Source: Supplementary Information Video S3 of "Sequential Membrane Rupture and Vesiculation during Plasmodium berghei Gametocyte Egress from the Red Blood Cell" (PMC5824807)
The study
The authors film gametocytes, the sexual blood stages of a rodent malaria parasite, in blood from infected mice. A gametocyte lies inside a red blood cell, surrounded by two membranes: the parasitophorous vacuole membrane and the red blood cell membrane. Diluting the blood in medium with xanthurenic acid activates the gametocytes, imitating uptake by a mosquito. The authors study how they leave the host cell.

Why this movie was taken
It is one of several example recordings of single female gametocytes (this one is Female 3). Unstained live cells, no fluorescent marker; a single greyscale panel, differential interference contrast, 100x objective, high-speed camera. The strain is not stated for this movie. Filming generally began about 2 min after activation; the exact start, frame interval and playback speed are not given. No clock or scale bar in the frames. Several cells are in view; no label marks the gametocyte.

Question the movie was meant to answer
What happens to the parasite, its host cell and the surrounding membranes after activation, and in what order?

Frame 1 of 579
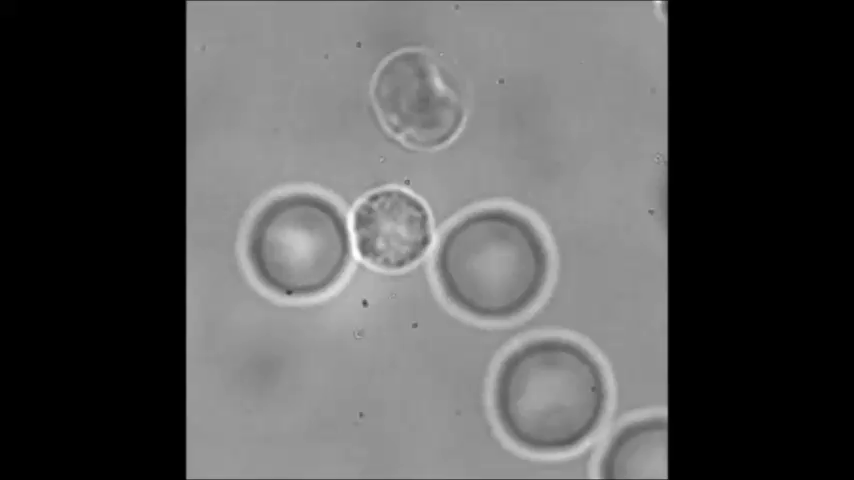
A female gametocyte is a parasite arrested inside a red blood cell until a mosquito bite, wrapped by the parasitophorous vacuole membrane and, outside that, the host's membrane. Other work shows that xanthurenic acid acts through cGMP and then calcium (PMC7145802), and that egress vesicles, including osmiophilic bodies, then discharge. The vacuole membrane is usually reported to fail first (PMC7522308). The perforin-like protein PPLP2 helps open the host membrane of both sexes in P. falciparum, but its loss in P. berghei was reported to affect males (PMC5104695), so what opens the host of a P. berghei female is less clear.

The smooth discs with broad, high-contrast rims are probably uninfected red cells still full of haemoglobin, a reference for an intact host. The smaller granular cell wedged between two of them is the best gametocyte candidate: it is round, packed with dark grains that could include haemozoin pigment, and about three-quarters as wide as its neighbours, like the females in the authors' companion recordings. No dark host cytoplasm surrounds it, so its host may already have lost haemoglobin. The isolated cell above has a thin rim, internal structure and a dimple along one flank; it may be a folded or infected red cell.

This first frame is too soft to show a faint empty membrane, so it cannot tell whether either membrane has opened.

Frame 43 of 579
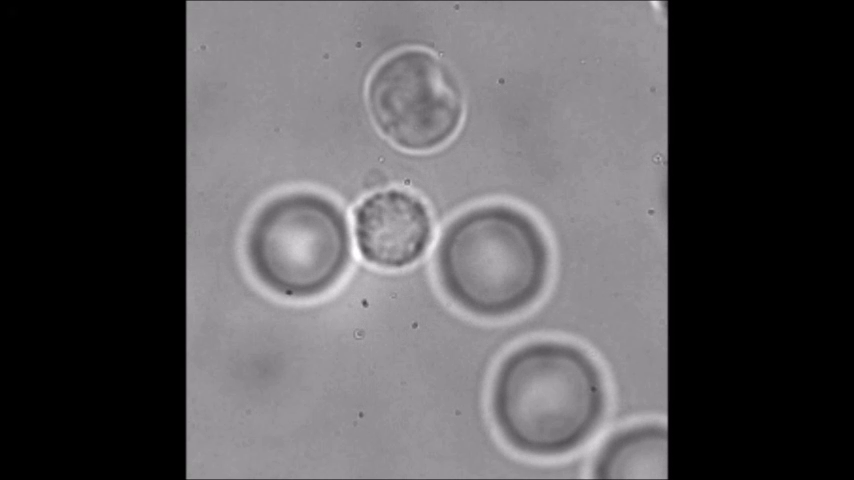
The granular cell, the likely female, carries a small lobe at its free edge, facing the isolated cell, and this lobe grows through the interval and is clearest now. It is grain-free, slightly darker than the medium and bounded by a thin bright edge, so it is probably a membrane-bound pocket holding something a little denser than medium, such as residual host cytoplasm or vacuole contents, rather than part of the parasite body. In the authors' companion recording of another female, a dark crescent bulges out at one edge of the parasite before release, so this lobe could be an early stage of the same process. A very faint line also curves round the neighbouring flank, possibly host membrane lying loosely over the parasite. The grains rearrange while the body stays round, showing a mobile interior.

The isolated cell's flank dimple begins to close and its lower notch softens, while its breadth, counting the faint outline already present there, hardly changes. A folded cell rolling slightly explains this better than swelling. Neither cell shows a rupture, so the order of membrane opening remains unresolved.

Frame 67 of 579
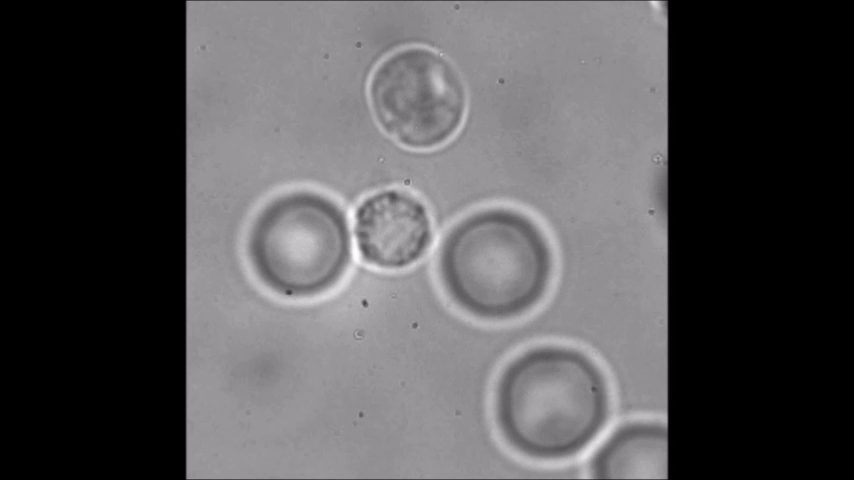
The likely female keeps its membrane lobe. The pocket becomes paler and less sharply bounded than at the previous note, but it is still traceable at the same edge, so it has neither detached nor been withdrawn. A pocket that weakens without moving may be thinning, changing its contents or tilting in the focal plane. The body stays the same size and its grains keep shifting, so the parasite itself appears intact. The faint line over the adjoining flank also persists, as expected of host membrane lying loosely round a compact parasite.

The isolated cell's dimple turns out of view: its rim is now a nearly continuous circle, with its bright patch inside and grey material on both sides. Its overall breadth is unchanged, so it has probably rolled rather than swollen.

The neighbouring red cells keep their strong contrast, so they show no sign of general lysis.

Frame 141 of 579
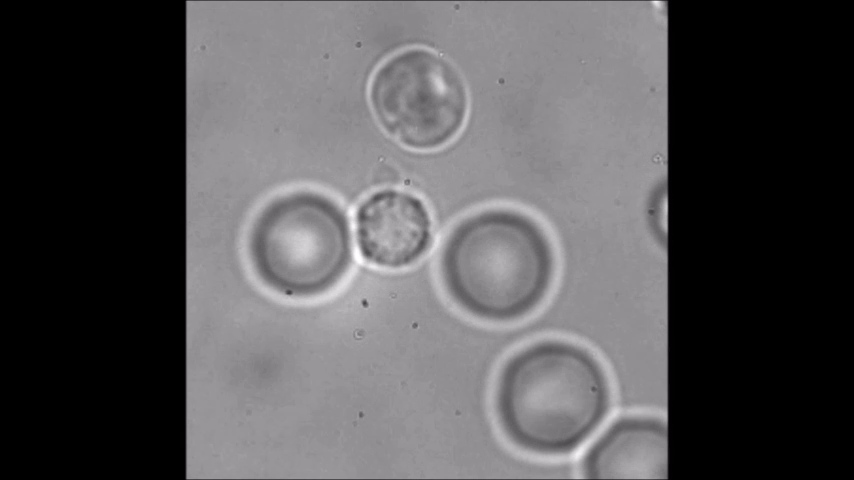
The likely female's membrane pocket enlarges and becomes better defined, growing gradually at the same edge from the faint state of the previous note. It is now a small triangle darker than the medium with a bright border, and a second, thinner outline continues from it over the adjoining flank. The fixed position suggests one weak or detached region of the surrounding membrane filling slowly, with material from the vacuole or the host a guess at its content. A leukocyte's lamellipodium would be expected to wander along the edge, and this does not. The parasite body keeps its size and place while its grains keep rearranging.

The isolated cell stays nearly circular and of constant size, with a small indentation at its lower flank and the bright patch unchanged. It shows no opening, collapse or release.

Whether the vacuole membrane has already opened inside the first cell cannot be seen, because the two host-side membranes are not resolved from each other.

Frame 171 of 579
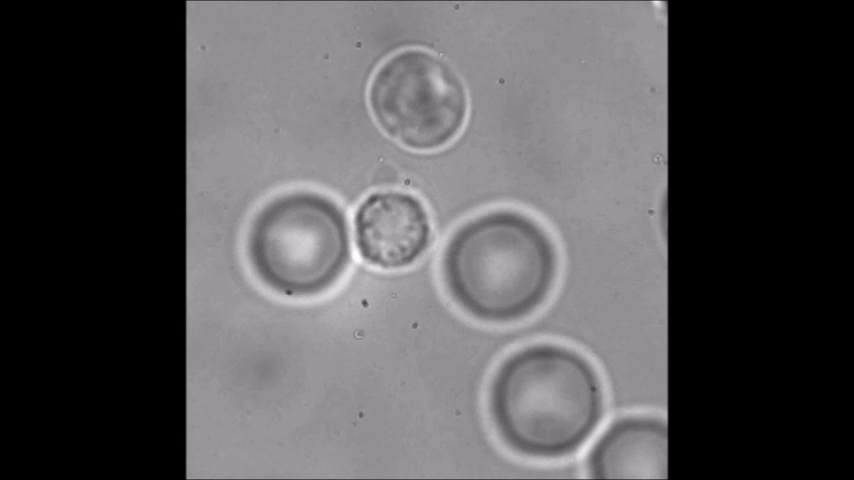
The likely female holds steady, with its dark membrane pocket still attached at the free edge and no release. The pocket keeps its place and its bright border, and the thin outline beside it still curves over the adjoining flank, so a loose membrane envelope seems to persist around one side of the parasite. The body stays round, unchanged in size and in place, while individual grains change position from moment to moment beneath an apparently intact plasma membrane. The delay suggests that whatever formed the pocket is not by itself enough to free the parasite.

The isolated cell keeps its size and nearly circular outline. Its lower indentation becomes shallower, which a slight tilt would explain as well as a flattening fold.

The neighbouring red cells drift a little but keep their strong contrast, so there is no general lysis. The order of membrane opening remains untested.

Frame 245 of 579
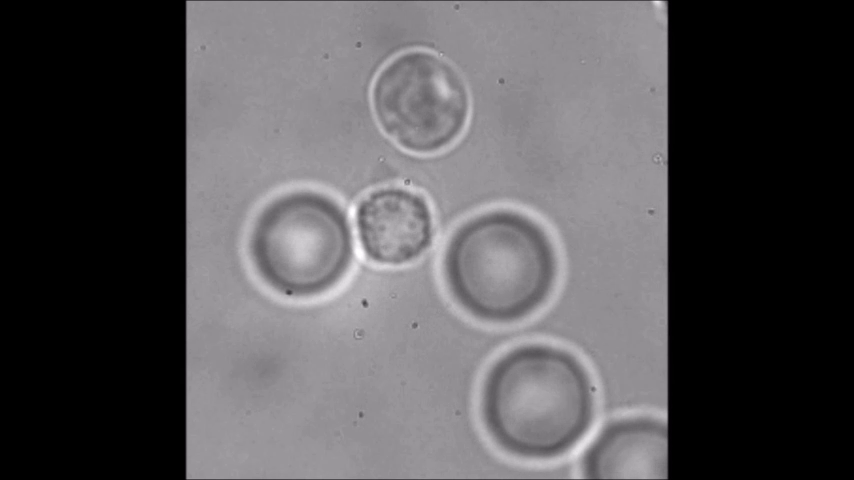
The likely female's membrane pocket becomes denser, standing out more strongly from the medium than in any earlier interval, and it is still prominent at the end. Continued filling with vacuole or residual host material, or membrane folding there, would produce this; a slight change in focus may contribute. The parasite body becomes a little squarer and shifts by a few hundredths of its diameter toward the pocket, and dark grains gather just inside that edge. The two sides of the boundary therefore seem to be changing together, although nothing shows material crossing it. The outer outline over the adjoining flank also becomes easier to follow, which supports a loose host membrane larger than the parasite.

The isolated cell keeps its size and unbroken rim, and its small lower indentation is distinct again, so the earlier softening was probably tilt.

No tear or release is visible, so the vacuole membrane's state is still unknown.

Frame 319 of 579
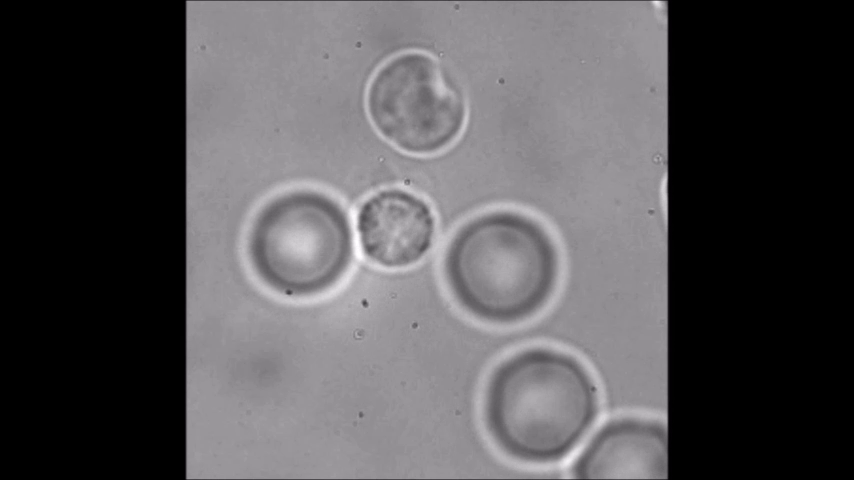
The likely female's dark pocket begins to narrow and lose density after its peak early in the interval, while the faint outer outline over the adjoining flank moves slowly outward. The envelope may be starting to loosen or expand there as the pocket spreads into it, though a change of view is possible. The parasite settles back by the few hundredths of its diameter that it had moved toward the pocket and becomes rounder again. A cluster of dark grains remains just inside that edge, and the rest keep rearranging in an otherwise unchanged body.

The isolated cell's dimple comes back into view: its bright patch becomes a pale wedge reaching the edge, with only a faint arc of rim across its mouth. The same faint flank was present at the start, so this is probably a folded cell rolling, not rupture.

The neighbouring red cells keep their contrast, so there is no general lysis.

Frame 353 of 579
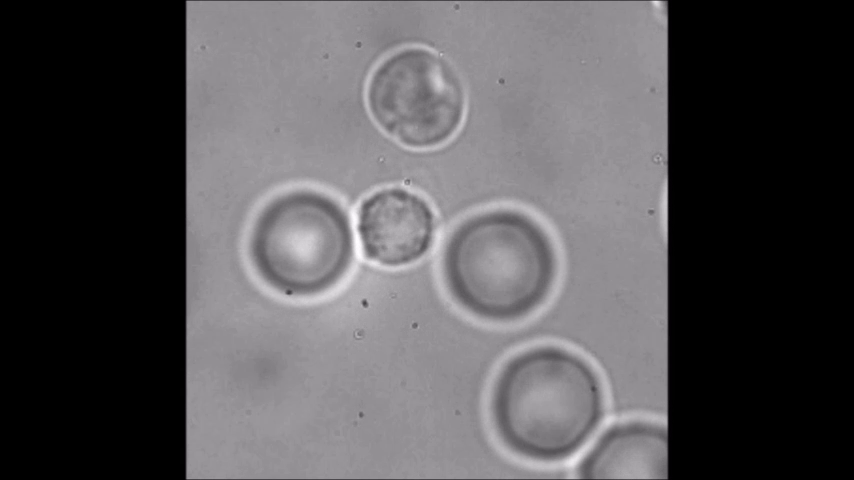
The likely female's dark pocket pales noticeably, losing contrast while its position holds. At the same time faint lines lie on both sides of it, well beyond the parasite's edge, so the pocket now seems to sit within a wider, nearly empty envelope. Its contents may be spreading into that space, or the membrane may be unfolding; this movie cannot separate the two. The parasite body keeps its size and place, and its grains keep rearranging, so the change is in the surrounding membrane and not in the parasite.

The isolated cell's cleft closes, its rim becomes nearly continuous and its lower indentation sharpens as the whole cell shifts slightly. That reversal fits a folded cell rocking, and argues against loss of haemoglobin from one pocket, which would not be expected to refill.

No vesicles or collapse appear, and the red cells only drift, so neither membrane can be said to have opened.

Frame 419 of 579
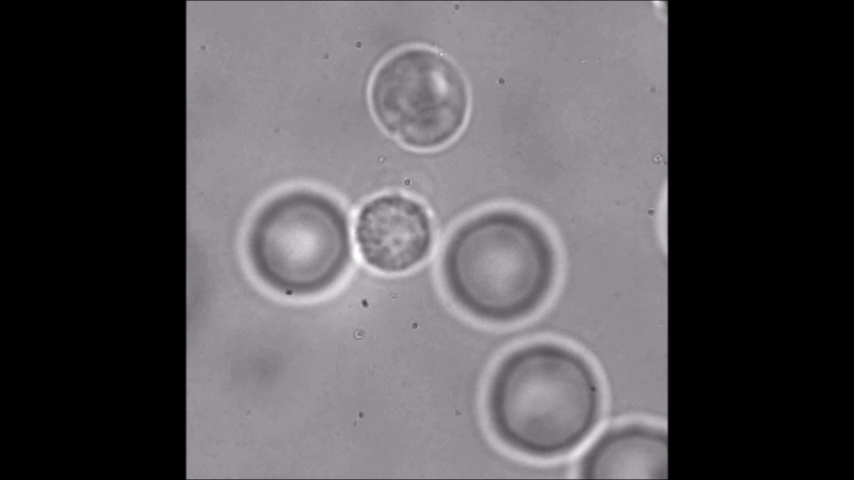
The likely female's host membrane is now showing as very faint, curved outlines on both sides of its free edge, as the dark pocket between them fades almost to the density of the medium. The simplest reading is a red-cell membrane that has lost its haemoglobin and is beginning to unfold or swell, with the pocket's contents spreading into it. A smaller arched line remains inside the wider outline; it could be a fold, or part of the vacuole membrane. The compact parasite settles away from this side by nearly a tenth of its diameter without changing size, so it may be starting to make room as the envelope lifts off it.

The outlines are close to the limit of visibility, but their position on both flanks and their continuity with the earlier faint line make a leukocyte's veil unlikely. No opening is resolved.

The isolated cell drifts slightly and keeps its rim and lower indentation, without egress progress.

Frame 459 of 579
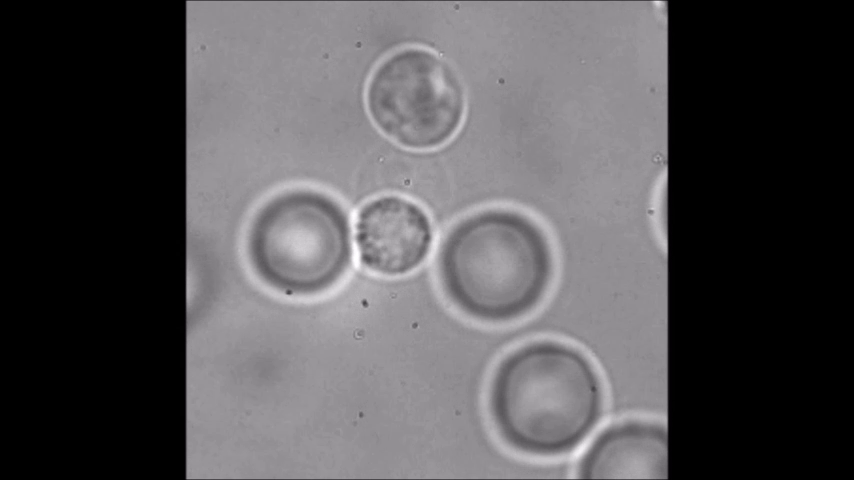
The female's host membrane expands: the faint outlines beyond its free edge rise and spread into a wide, nearly empty dome about nine-tenths as broad as a neighbouring red cell. Medium-like contents within a red-cell-sized outline identify it as probably a host ghost that has lost its haemoglobin, with the compact parasite at its edge. Inflow of medium or release of stored membrane tension could unfold it; the cause is not shown. Fainter curved lines lie inside the dome, including a rounded profile where the dark pocket used to be. They could be vacuole membrane, vesicles or folds of the ghost.

The parasite barely moves at first, edging away by only a few hundredths of its diameter. Its grains keep shifting and lie more along its edges by the end, so its interior remains mobile. No tear is visible, so the order of opening stays unresolved.

The isolated cell's rim thins again beside its bright patch, a reversible change seen before.

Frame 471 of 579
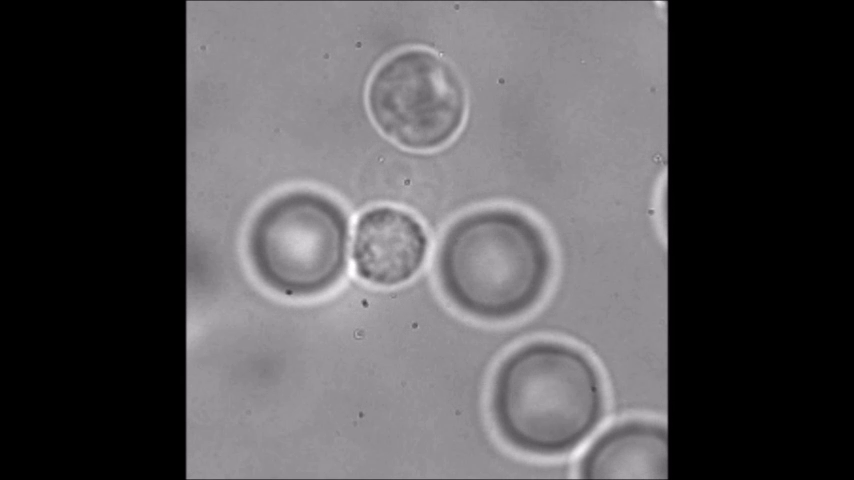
The female starts to leave its host ghost, accelerating away from the faint membrane dome and deeper between its two red-cell neighbours. It covers about a seventh of its diameter, slowly at first and roughly three times faster by the end, while the neighbours barely shift and the dome stays nearly in place. Fluid drift does not explain that, and a leukocyte veil should have been drawn along with its cell. Female gametes are known to lack a flagellum, so the push is probably passive. A slow expansion followed by sudden movement suggests that something holding the parasite gave way, perhaps an opening in the ghost through which membrane tension could expel it, but no opening is resolved.

Curved lines still lie inside the dome, and they become less regular as the parasite pulls away, so internal membrane may be rearranging.

The parasite keeps its size and its grains keep rearranging, so its own plasma membrane appears intact.

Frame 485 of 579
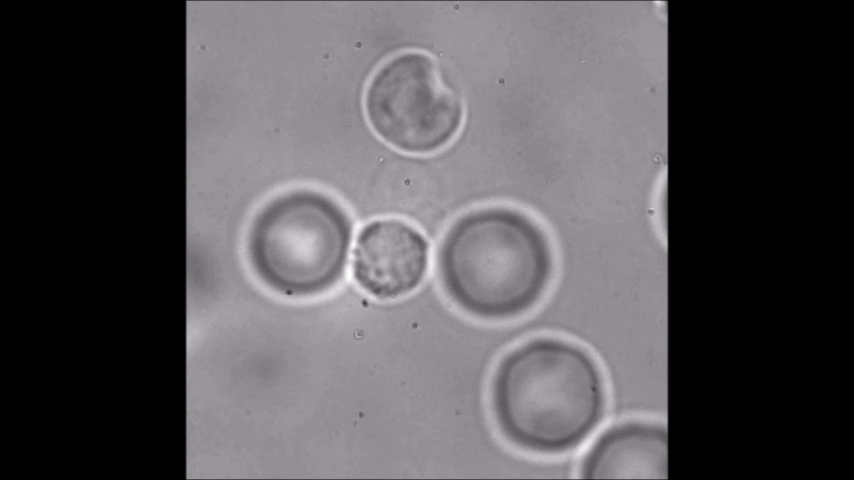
The female continues to leave as its host ghost contracts behind it. The parasite moves another sixth of its diameter between its red-cell neighbours, fastest in the first few frames and then slowing, while those neighbours shift little. Over the same frames the faint dome narrows by about a fifth, mostly by its far flank drawing inward. The expulsion and the contraction coincide, so an elastic recoil of the emptied membrane could supply the push; the ghost could equally be shrinking because the parasite no longer props it open.

The parasite stays round and the same size, so nothing suggests it is squeezed through a tight opening. Its grains keep rearranging, leaving paler patches between them. The inner lines in the dome blur together, and neither a torn edge nor a tether can be made out.

The isolated cell's cleft reopens late as its lower indentation flattens, again suggesting a folded cell rocking rather than egress.

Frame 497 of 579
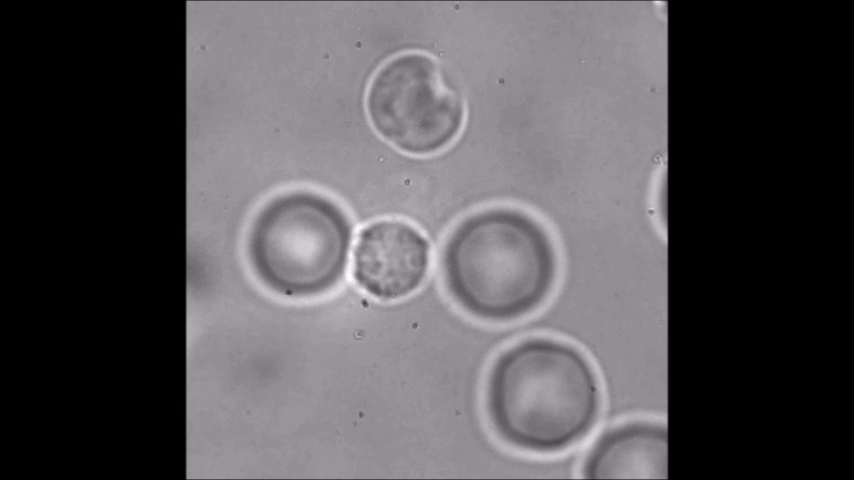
The female comes to rest: after a last shift of a few hundredths of its diameter it stops between its red-cell neighbours, round and unchanged in size. Whatever pushed it has apparently been spent, as expected if a recoiling host membrane supplied the force and the parasite has no motility of its own. Being wedged against a neighbour could also hold it. The red cell on its other side drifts slightly away without pulling it along.

The host ghost keeps contracting beside it. The dome becomes narrower and its far flank indistinct, while the flank nearer the drifting red cell can still be followed as a curved edge moving inward. That orderly inward movement argues for a collapsing or folding membrane, although some of the fading may be loss of focus. No separate vesicles are resolved, so the order of membrane opening remains unproven.

Grains keep shifting around paler, rounded patches, so the parasite's interior stays mobile. The isolated cell keeps its cleft open, without progress towards egress.

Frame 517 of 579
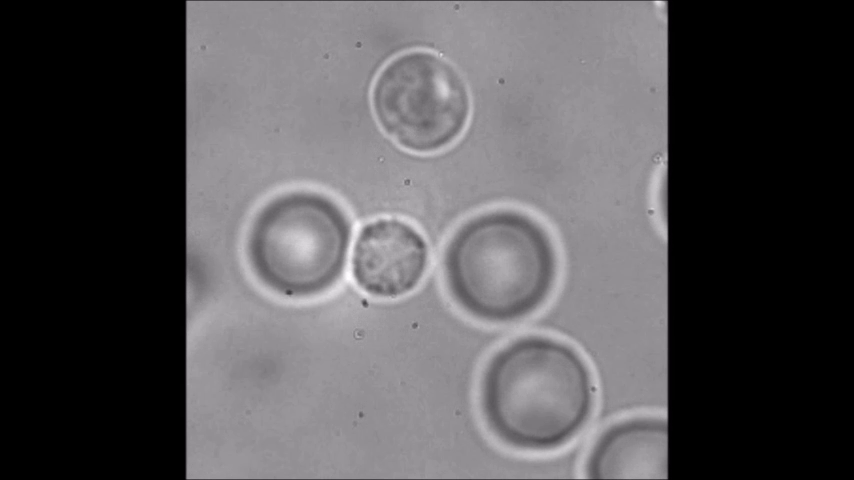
The female stays at rest between its red-cell neighbours while the remains of its host ghost fold down. The surviving flank of the dome sharpens into a single curved edge, then sweeps inward and drops toward the gap between the parasite and the neighbouring red cell, so by the end no dome is left. This is most simply an emptied membrane collapsing after its occupant has moved out. The movement of a continuous edge argues against mere loss of focus, and the membrane has not yet broken into distinguishable pieces.

The parasite remains round and unchanged in size, and its grains keep reshuffling, which shows a fluid interior under an intact plasma membrane; small-particle jostling would look the same and need not mean active transport. No opening shows which membrane failed first.

The isolated cell's cleft closes again, its rim becomes continuous and its lower indentation sharpens, repeating the earlier rocking of a folded cell. The red cells only drift, without lysis.

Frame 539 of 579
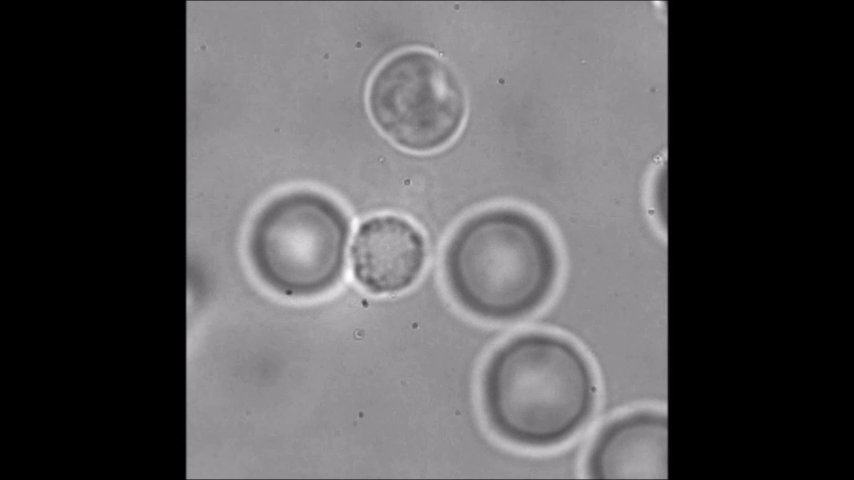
The collapsed host membrane beside the female now shows small, rounded outlines, each up to about a third of the parasite's diameter. They become traceable in the second half of the interval where the dome had stood, and they keep their positions for many frames, so the ghost or trapped vacuole membrane has probably begun to break into vesicles. Rounded folds of one continuous membrane could look similar at this contrast. Small vesicles also remain beside the parasite in the authors' companion recordings of other females.

The parasite drifts back toward these remnants by about a twentieth of its diameter while the red cell it touches stays still, so it may be lightly tethered or simply relaxing after the push. It stays round and the same size. Grains lie mostly along its edge around a paler centre, much as before; the dark rim has been present throughout and need not mean sorting. Its red-cell neighbour is flattened where they touch, suggesting close contact.

The isolated cell rocks as before, and the red cells do not lyse.

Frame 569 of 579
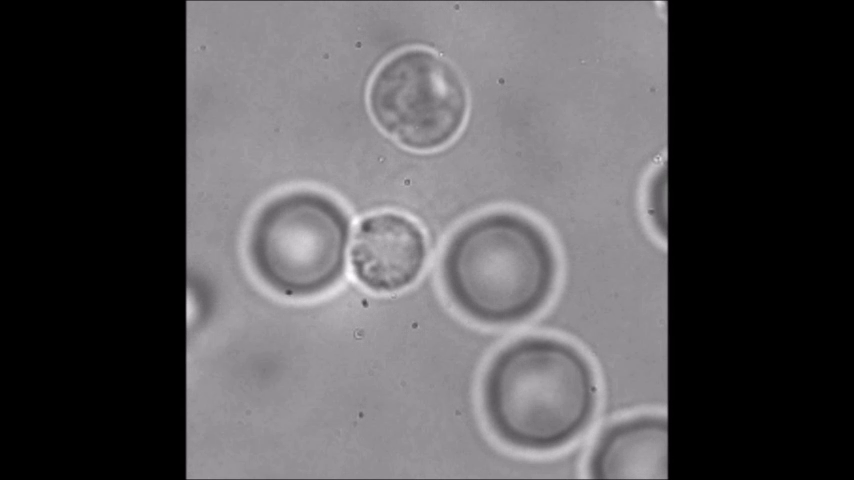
The female rests beside the fragments of its host membrane. Three small, faint, rounded outlines can now be traced near its free edge, including one that has become clear against the neighbouring red cell. They stay separate for much of the interval, which supports vesiculation of the emptied ghost over a membrane that has only left focus. Whether they derive from host or vacuole membrane cannot be told without a label, and no link to the parasite can be resolved.

The parasite stays round and the same size, shifting back toward them by only a few hundredths of its diameter. Its dark grains gather more coarsely on the side pressed against the red cell, leaving a smoother, paler area opposite. Grains that keep changing places suggest a fluid cytoplasm, or the whole parasite turning against its neighbour, inside an apparently intact plasma membrane.

The isolated cell's indentation sharpens as its rim fills in, again like a folded cell rocking. The red cells only drift, without lysis.

